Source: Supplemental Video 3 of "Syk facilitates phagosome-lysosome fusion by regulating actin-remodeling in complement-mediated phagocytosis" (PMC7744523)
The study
The authors use human leukaemic HL60 cells, differentiated into macrophage-like cells with vitamin D3 and TPA, and knock out the tyrosine kinase Syk by CRISPR/Cas9. They test what Syk does after particles coated with complement are taken up.

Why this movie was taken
It shows the parental (Syk-expressing) cells; a companion movie shows Syk-knockout cells. Cells were given complement-opsonized, heat-killed Candida albicans yeasts for 15 min, unbound yeasts were washed off, and living cells were imaged by confocal microscopy. Left panel: DIC (transmitted light). Right panel: fluorescence, with SiR-actin (magenta, F-actin) and LysoTracker Green (green, acidic compartments such as lysosomes). No separate fluorescent label on the yeasts is described. One image every 60 s; the legend gives 15 to 57 min after adding yeasts, and the printed clock runs from 0 to 41 min. Scale bar 5 µm.

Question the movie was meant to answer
How do the F-actin and LysoTracker signals at and around individual phagosomes behave over time in parental cells?

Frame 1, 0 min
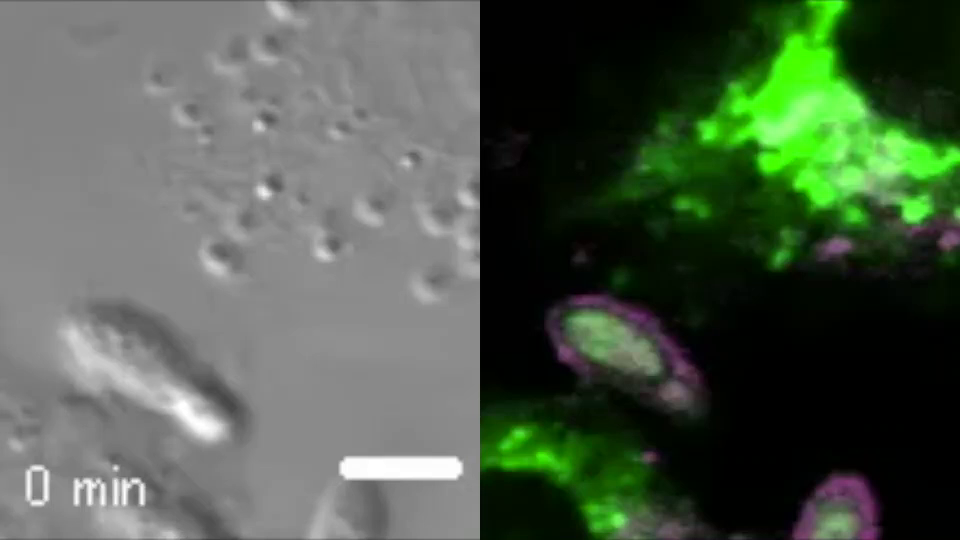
These macrophage-like cells take up complement-coated yeast mainly, in other work, through the integrin CR3 (αMβ2), which binds iC3b. Receptor engagement drives actin assembly around the particle. Normally, the new phagosome then sheds its actin, acquires proton pumps and fuses with lysosomes, becoming acidic and degradative. Syk signals downstream of several phagocytic receptors, and the study asks what it does after uptake. These parental cells provide the reference: does actin leave each phagosome, and do acidic compartments reach it?

About 15 min after yeasts were added, the system appears to be at an early, actin-rich stage. An elongated yeast near the lower-left cell and another at the lower edge are each outlined by SiR-actin, consistent with an F-actin shell around a new phagosome, although one optical plane cannot prove that either is fully internalized. The upper macrophage holds most of its LysoTracker-positive compartments in a dense cluster, probably juxtanuclear, with a few scattered outward, and no continuous acidic rim surrounds either yeast. The yeast bodies carry a paler signal in both channels; since dead yeast can absorb dye or autofluoresce, this core is not by itself evidence of phagosome acidification. The rim will be more informative.

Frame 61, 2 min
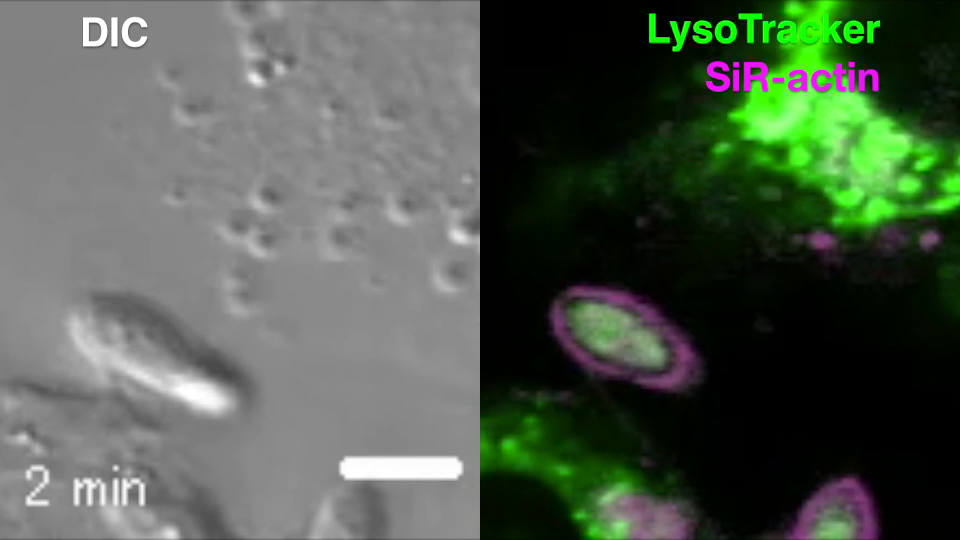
The phagocytes have not moved on to phagosome acidification. The elongated yeast keeps its SiR-actin outline, and its far end, ragged at 0 min, is now enclosed by an even band. Actin may have finished assembling there, but a small focus change would look the same. A dark gap, probably the unstained yeast wall, separates the band from the pale core. Because neither yeast's band has thinned and little cytoplasm is visible around either, dye bound to the yeast surface remains an alternative to host F-actin.

The upper macrophage rearranges its acidic compartments within a minute. Its outlying LysoTracker-positive vesicles, including those nearest the yeast, fade from the plane while the main cluster reshapes, probably through microtubule-based transport plus movement in depth. None collects at the yeast's rim. In the lower-left cell, a faint SiR-actin patch becomes a rounded, brighter body beside acidic vesicles, possibly another phagosome coming into focus or gaining actin.

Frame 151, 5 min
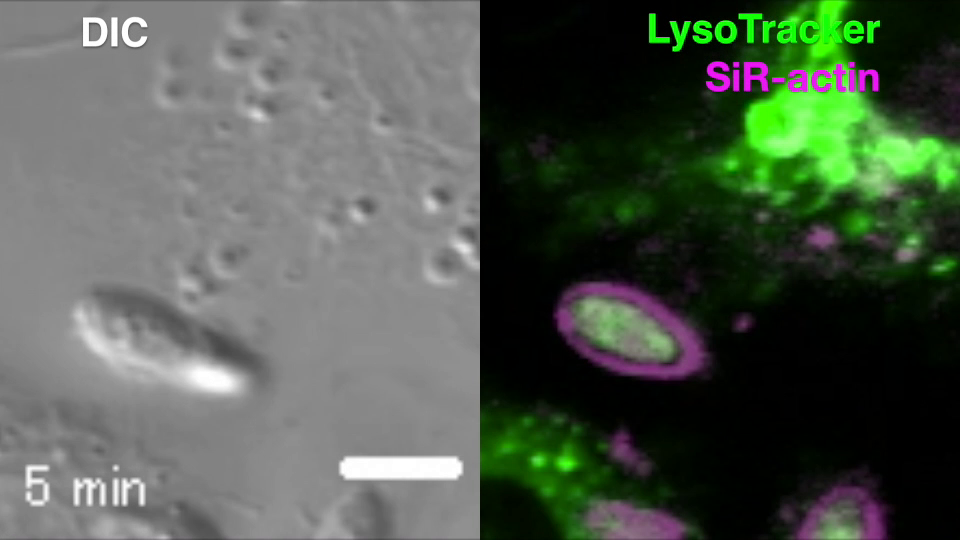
The phagosome-like yeast still appears to be gaining actin while the cells around it remodel. Its continuous SiR-actin band is about a fifth brighter than at 2 min, whereas the pale yeast core and the lower-left cell's actin-positive body change much less, so actin assembly probably contributes and not only probe loading. There is no LysoTracker-positive rim, so neither actin shedding nor acidification is evident. A small SiR-actin patch also appears off the yeast's refractile end, about 2 µm away at 4 min and nearer 1.5 µm at 5 min, possibly the edge of an advancing protrusion.

The upper macrophage loosens the lower edge of its acidic cluster. A clump separates, then smaller vesicles spread outward, probably carried along microtubules, but none reaches the yeast. Vacuoles or droplets seen in DIC do move up to the yeast's edge without clear LysoTracker signal there. This weakens my earlier point about scant cytoplasm: a thin sheet of this macrophage may reach or cover the yeast.

The lower-left cell draws back from the yeast. A thin SiR-actin strand lies between them at 3 to 4 min, then only a compact patch remains near the cell, consistent with a retracting protrusion or tether.

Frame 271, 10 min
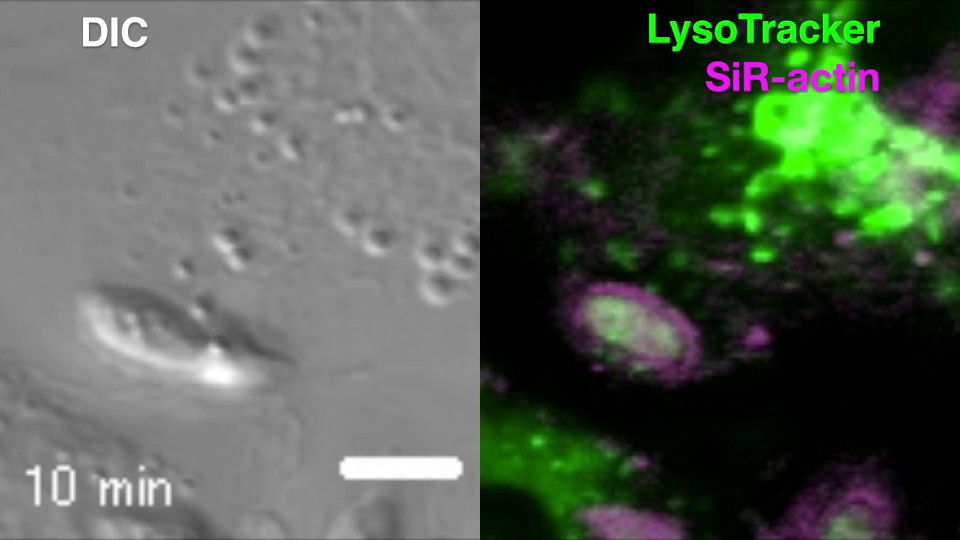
The upper macrophage seems to be extending around the yeast while the SiR-actin band begins to break up. The small actin patch reaches the yeast's refractile end by 6 to 7 min; at 8 min a faint SiR-actin strand joins it to the band, and by 10 min this is the start of an arc leading away from the yeast, probably the leading edge of a cell sheet closing over it. In DIC, a thin spike appears at the same end at 8 min and fine curved folds lie beyond it by 10 min, probably membrane ruffles.

The band itself is smooth and brightest at 6 to 7 min, becomes uneven at 8 min, and by 10 min is grainy, about a quarter dimmer, with its dark inner gap largely lost. This could be early actin disassembly. The yeast core and the lower-left cell's actin-positive body dim little, which argues against bleaching. However, the lower-edge yeast blurs at the same time and the lower-left cell's vesicles lose definition, so a focus shift could explain part of it.

The macrophage also sends acidic compartments outward. Short LysoTracker-positive extensions leave the cluster by 8 min, and separate vesicles lie nearer the yeast by 10 min, probably moving along microtubules. No acidic rim has formed, so lysosome delivery is not yet evident.

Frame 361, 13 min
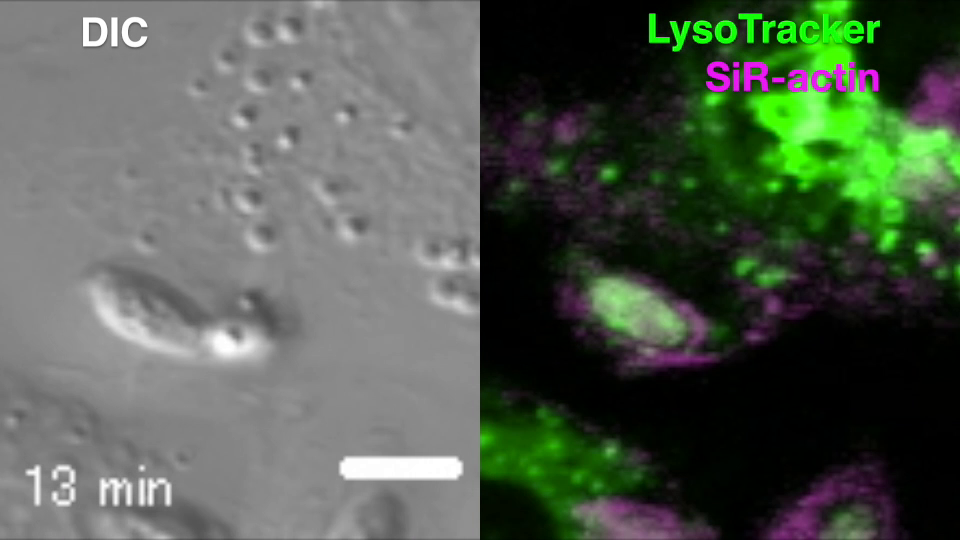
The upper macrophage now shows an actin-lined margin running past the yeast. The strand that joined the actin patch to the yeast's refractile end by 8 to 10 min sharpens at 11 min into a curved arc. By 12 min this encloses a pocket with weak LysoTracker haze, and by 13 min it lies closer along the yeast's outer side. It is probably cortical actin at the cell edge, which makes internalization more likely, though one plane cannot show closure. In DIC, granules or small vacuoles gather at the same end, consistent with cytoplasm there.

The band around the yeast has lost about 40% of its SiR-actin since 7 min. It is faint and diffuse at the opposite tip but still distinct at the refractile end. The yeast's own pale staining and the lower-left cell's actin-positive body have barely dimmed, and vesicles in that cell are sharp at 13 min, so local actin disassembly gains support over bleaching or general defocus, although tilt remains possible. The lower-edge yeast keeps a broad actin signal.

Acidic vesicles thin out at 11 min, then spread outward again by 13 min, a few stopping about 3 µm from the yeast. LysoTracker in the yeast core, level until 12 min, starts to rise at 13 min, but no acidic rim has formed.

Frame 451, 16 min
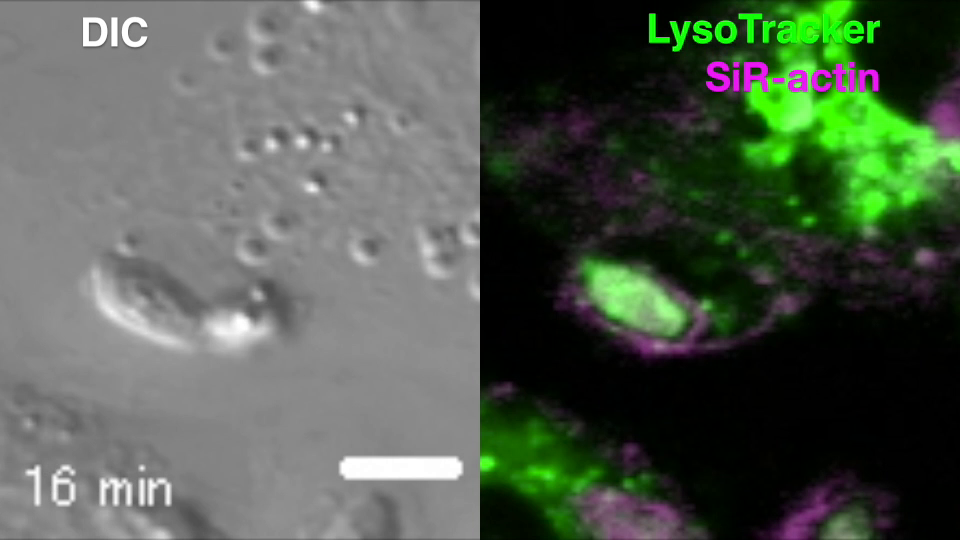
The upper macrophage now holds the yeast inside its own actin-lined edge, and the phagosome begins to acidify as the first acidic vesicles appear to reach it. The SiR-actin strand becomes a nearly continuous arc by 15 to 16 min, running from the yeast's outer side back to the cell. It encloses a pocket of weak LysoTracker signal where DIC shows the refractile body. That body is probably a second yeast or a bud lying out of the imaging plane, because the pocket lacks the pale staining that marks the first yeast's core. The arc fits cortical actin bounding host cytoplasm and strengthens the case for uptake.

A LysoTracker punctum sits in the actin band on the outer side from 15 min, and another lies against the band at the refractile end by 16 min, which suggests docking but does not show fusion.

The inner band remains clear at the refractile end and along the outer side and loses little more signal than it had by 13 min. The early partial loss of actin has therefore slowed rather than run to completion.

The yeast core's LysoTracker is now about 40% above its starting level, most at its far tip, where little actin is visible. The right-hand lower-edge yeast stays pale, so this is probably early, phagosome-specific acidification, though delayed dye entry is possible. Meanwhile, most outlying acidic vesicles leave the plane or rejoin the cluster.

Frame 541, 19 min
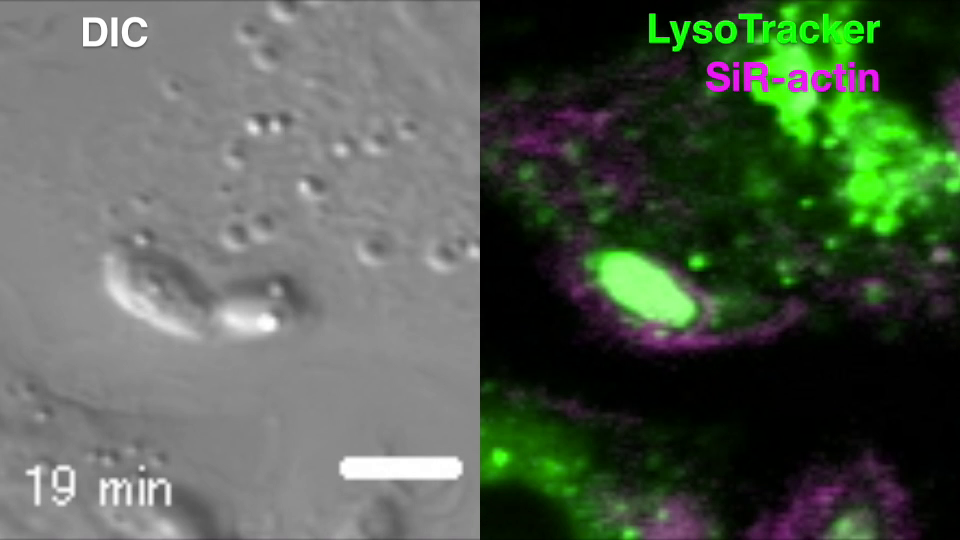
The phagosome around the elongated yeast now appears to be acidifying quickly. The LysoTracker signal in its core, patchy at 16 min, fills in by 18 min and is almost uniformly bright at 19 min, at display saturation and about twice its starting level. The yeast's own SiR-actin staining does not change, so the core is not simply coming into better focus or taking up dyes generally. The right-hand lower-edge yeast is still pale at 18 min, with only a small brighter patch by 19 min, which argues against a general staining change. Proton pumping by the V-ATPase is the probable cause, with the porous dead yeast trapping dye throughout. In mouse macrophages, heat-killed Candida phagosomes became LysoTracker-positive on average 2 to 4 min after engulfment, and the dye penetrated the particle (PMC4324242). By that measure this phagosome may have sealed only shortly before 13 min. I earlier expected a rim to be more informative, but here the rise within the core is the better readout.

The actin shell was partly shed before this began, losing about 40% of its signal between 7 and 12 min, but the remainder still lines the refractile end and outer side and holds steady through 19 min. Acidification can therefore proceed while much of the shell persists.

The macrophage also brings several acidic vesicles between its main cluster and the yeast at 18 min. By 19 min fewer remain, one close to the phagosome's inner side. Fusion could explain this, but so could movement out of plane.

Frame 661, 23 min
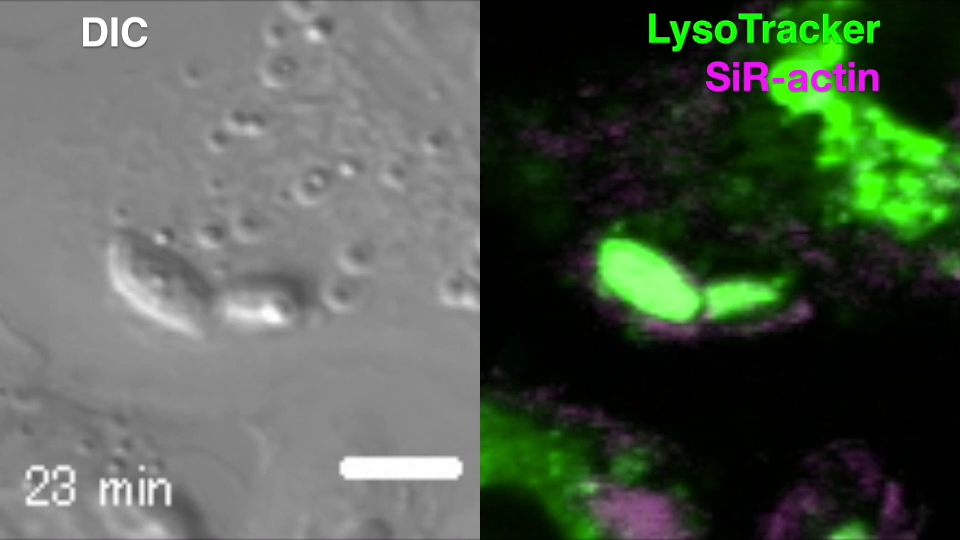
The macrophage now strips most of the remaining actin from its first, fully acidic phagosome. LysoTracker in the yeast body has levelled off at display saturation, and the SiR-actin around it falls by nearly half between 19 and 21 min, leaving remnants along the outer side and junction. The lower-left cell's actin-positive body does not dim over the same minutes, so bleaching is unlikely. Puncta collect along the phagosome's outer side by 21 to 22 min, consistent with docking.

The refractile body beside it now enters the imaging plane as a second yeast or an attached bud. Its haze, still patchy at 22 min, becomes a bright, sharply bounded strip by 23 min. Its pale SiR-actin staining grows in step with its LysoTracker signal, and LysoTracker is already about three times stronger than that staining at 20 min, whereas the first yeast's core began with the two about equal. This body therefore seems to have been acidic when it came into view, and the jump reflects focus more than sudden proton pumping. The actin arc would line this particle's phagosome, the cell cortex, or both.

The right-hand lower-edge yeast now appears to acidify as well: its core brightens with LysoTracker from 19 to 21 min inside a wide, frilled actin collar, which breaks into pieces by 23 min. This fits the same order in a separate phagosome, though the frame edge cuts it off and it is shifting.

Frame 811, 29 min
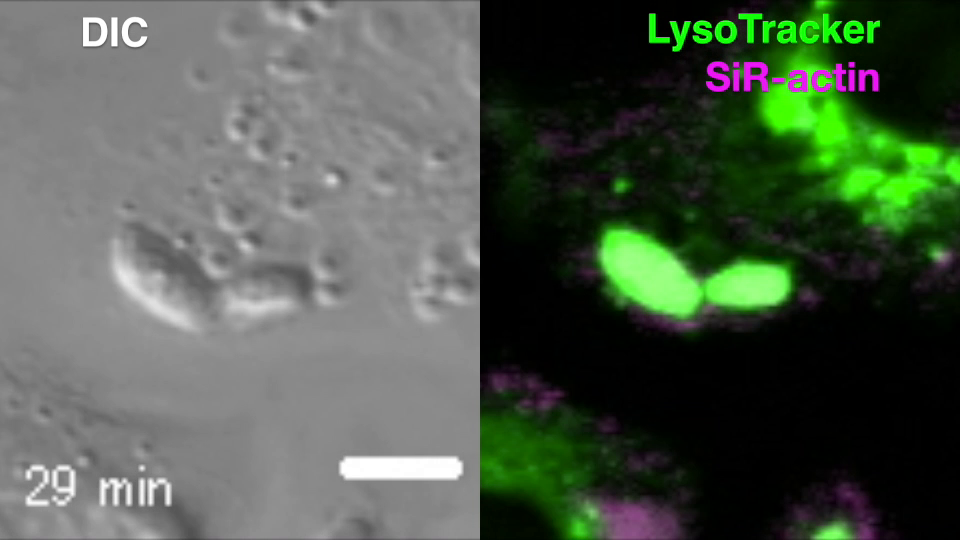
The second yeast body comes fully into view, already acidic, while the actin beside it is lost. Its LysoTracker signal broadens from a narrow strip at 23 min to fill the body by about 27 to 28 min, matching its neighbour at display saturation. Its pale SiR-actin staining broadens over the same minutes, and in DIC the refractile body becomes a sharp oval, so the widening is probably the yeast settling into the imaging plane and not gradual filling with dye. When it first acidified cannot be read. The first phagosome stays bright, so acidity appears to be maintained.

The SiR-actin arc beneath the second yeast is still continuous at 25 min, thins by 27 min, and is reduced to remnants at the junction and far tip by 28 to 29 min. Actin in the lower-left cell's rounded body holds steady, which favours local disassembly over bleaching, although the second yeast's change of focus may contribute.

The macrophage's main acidic cluster resolves into fewer, larger bodies, perhaps by lysosome fusion or a change of plane. A punctum near the second phagosome at 25 min is gone by 27 min, but fusion is not visible.

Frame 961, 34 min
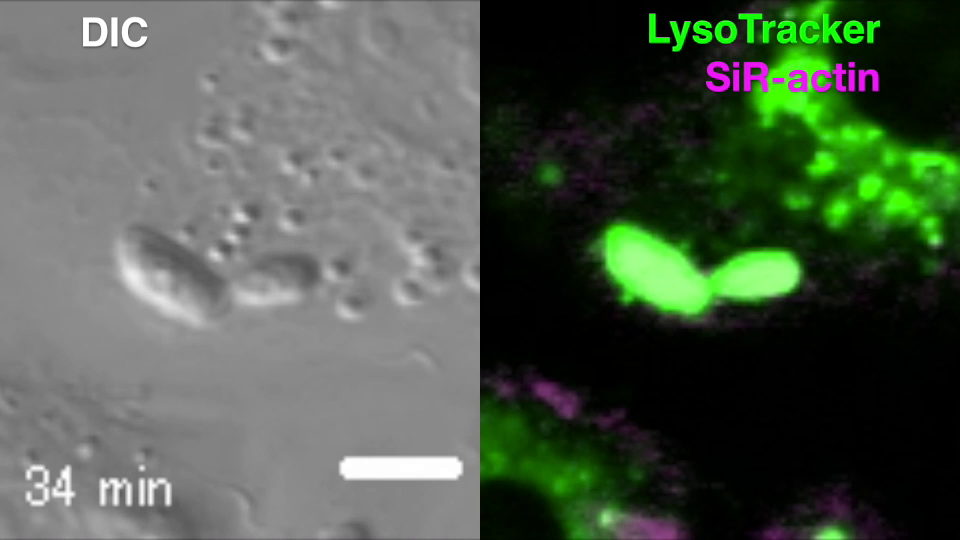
The macrophage now holds two mature, acidic yeast-containing compartments with very little actin left around them. The SiR-actin remnant beneath their junction fades to scattered specks by 34 min, while the lower-left cell keeps a distinct actin-rich edge, again favouring local actin loss. Neither phagosome regains a shell.

Acidic signal now extends beyond the yeast bodies. Both cores stay at display saturation, so change inside them can't be read, but LysoTracker alone thickens into a margin a few tenths of a micrometre wide around the pale-stained cores and fills the dark gap first seen at 2 min. This probably means that the wall and the phagosomal space beneath the membrane hold dye too, although spread from the saturated cores could widen it. Small LysoTracker-positive bumps on this margin, clearest on the first phagosome's outer side at 34 min, could be docked lysosomes or membrane buds; neither fusion nor fission is visible.

The macrophage's acidic cluster loosens from 31 min, and by 33 to 34 min separate vesicles extend from its lower edge toward the second phagosome. This probably reflects transport along microtubules, although a focus change may help resolve them. It weakens my 29 min suggestion that lysosomes had fused into larger bodies.

The second yeast's free end tilts toward the cell while the junction holds, consistent with an attached bud or two yeasts held together.

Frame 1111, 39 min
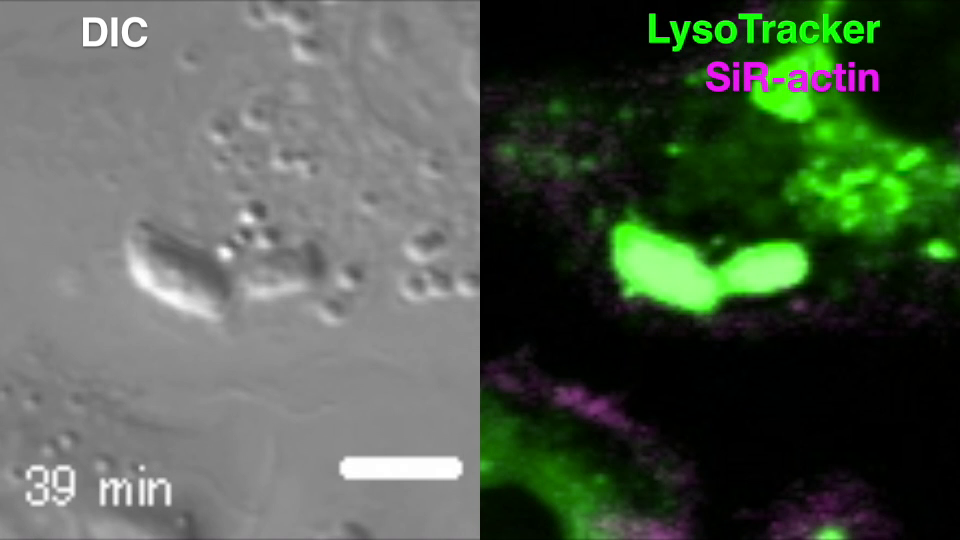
The macrophage keeps both yeast bodies in the same late state: acidic, with no continuous actin shell re-forming. The faint SiR-actin haze beneath the second comes and goes, broadest at 38 min, without becoming a clear arc. The yeast bodies stay at display saturation, and the dark line that separated them fills with LysoTracker signal between 36 and 39 min. The two may now share one acidic space, as expected for a mother yeast and bud in a single phagosome, but blur from two saturated bodies could also bridge so narrow a gap.

Vesicle traffic continues around them. Small LysoTracker-positive bodies appear in the thin cytoplasm beyond the first phagosome from 36 min, and some lie near its far tip by 38 min, where a bump forms at 37 min. Late lysosome docking is possible, but so is budding. Droplets or vacuoles seen in DIC crowd the junction by 38 to 39 min without matching acidic signal, so they are probably lipid droplets or non-acidic vacuoles. The main acidic cluster keeps rearranging minute by minute.

The lower-left cell's rounded actin body dims after 35 min, so it no longer serves as a bleaching control; the cell's persistent actin-rich edge still supports local loss at the phagosomes.

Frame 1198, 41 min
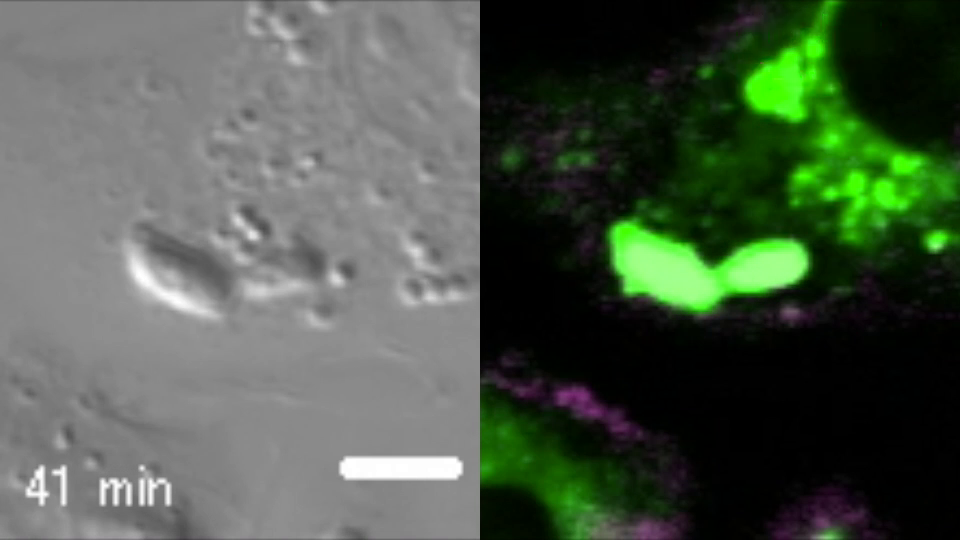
The macrophage ends the recording with both yeast bodies stably acidic and almost free of actin. Both remain at display saturation, with LysoTracker continuous across their junction. A small SiR-actin spot beneath the second phagosome is faint at 39 min, lost at 40 min and clearer at 41 min, so it is probably a transient cortical patch rather than a rebuilt shell.

Acidic compartments keep shifting. The main cluster opens into separate bodies, and a short extension points toward the second phagosome by 41 min without visibly reaching it. The cluster curves around a large dye-free region, probably the nucleus, which supports the juxtanuclear position suggested at the start. The compact acidic mass beside it could be clustered lysosomes or an older phagosome.

Overall, the first phagosome lost about 40% of its actin before it began to acidify at 13 min, kept the rest while LysoTracker rose, shed most of it at 19 to 21 min as the signal levelled off, and stayed acidic. The right-hand lower-edge yeast seems to follow the same order; the second yeast body entered the imaging plane already acidic and cannot be timed. Whether this depends on Syk requires the knockout movie.

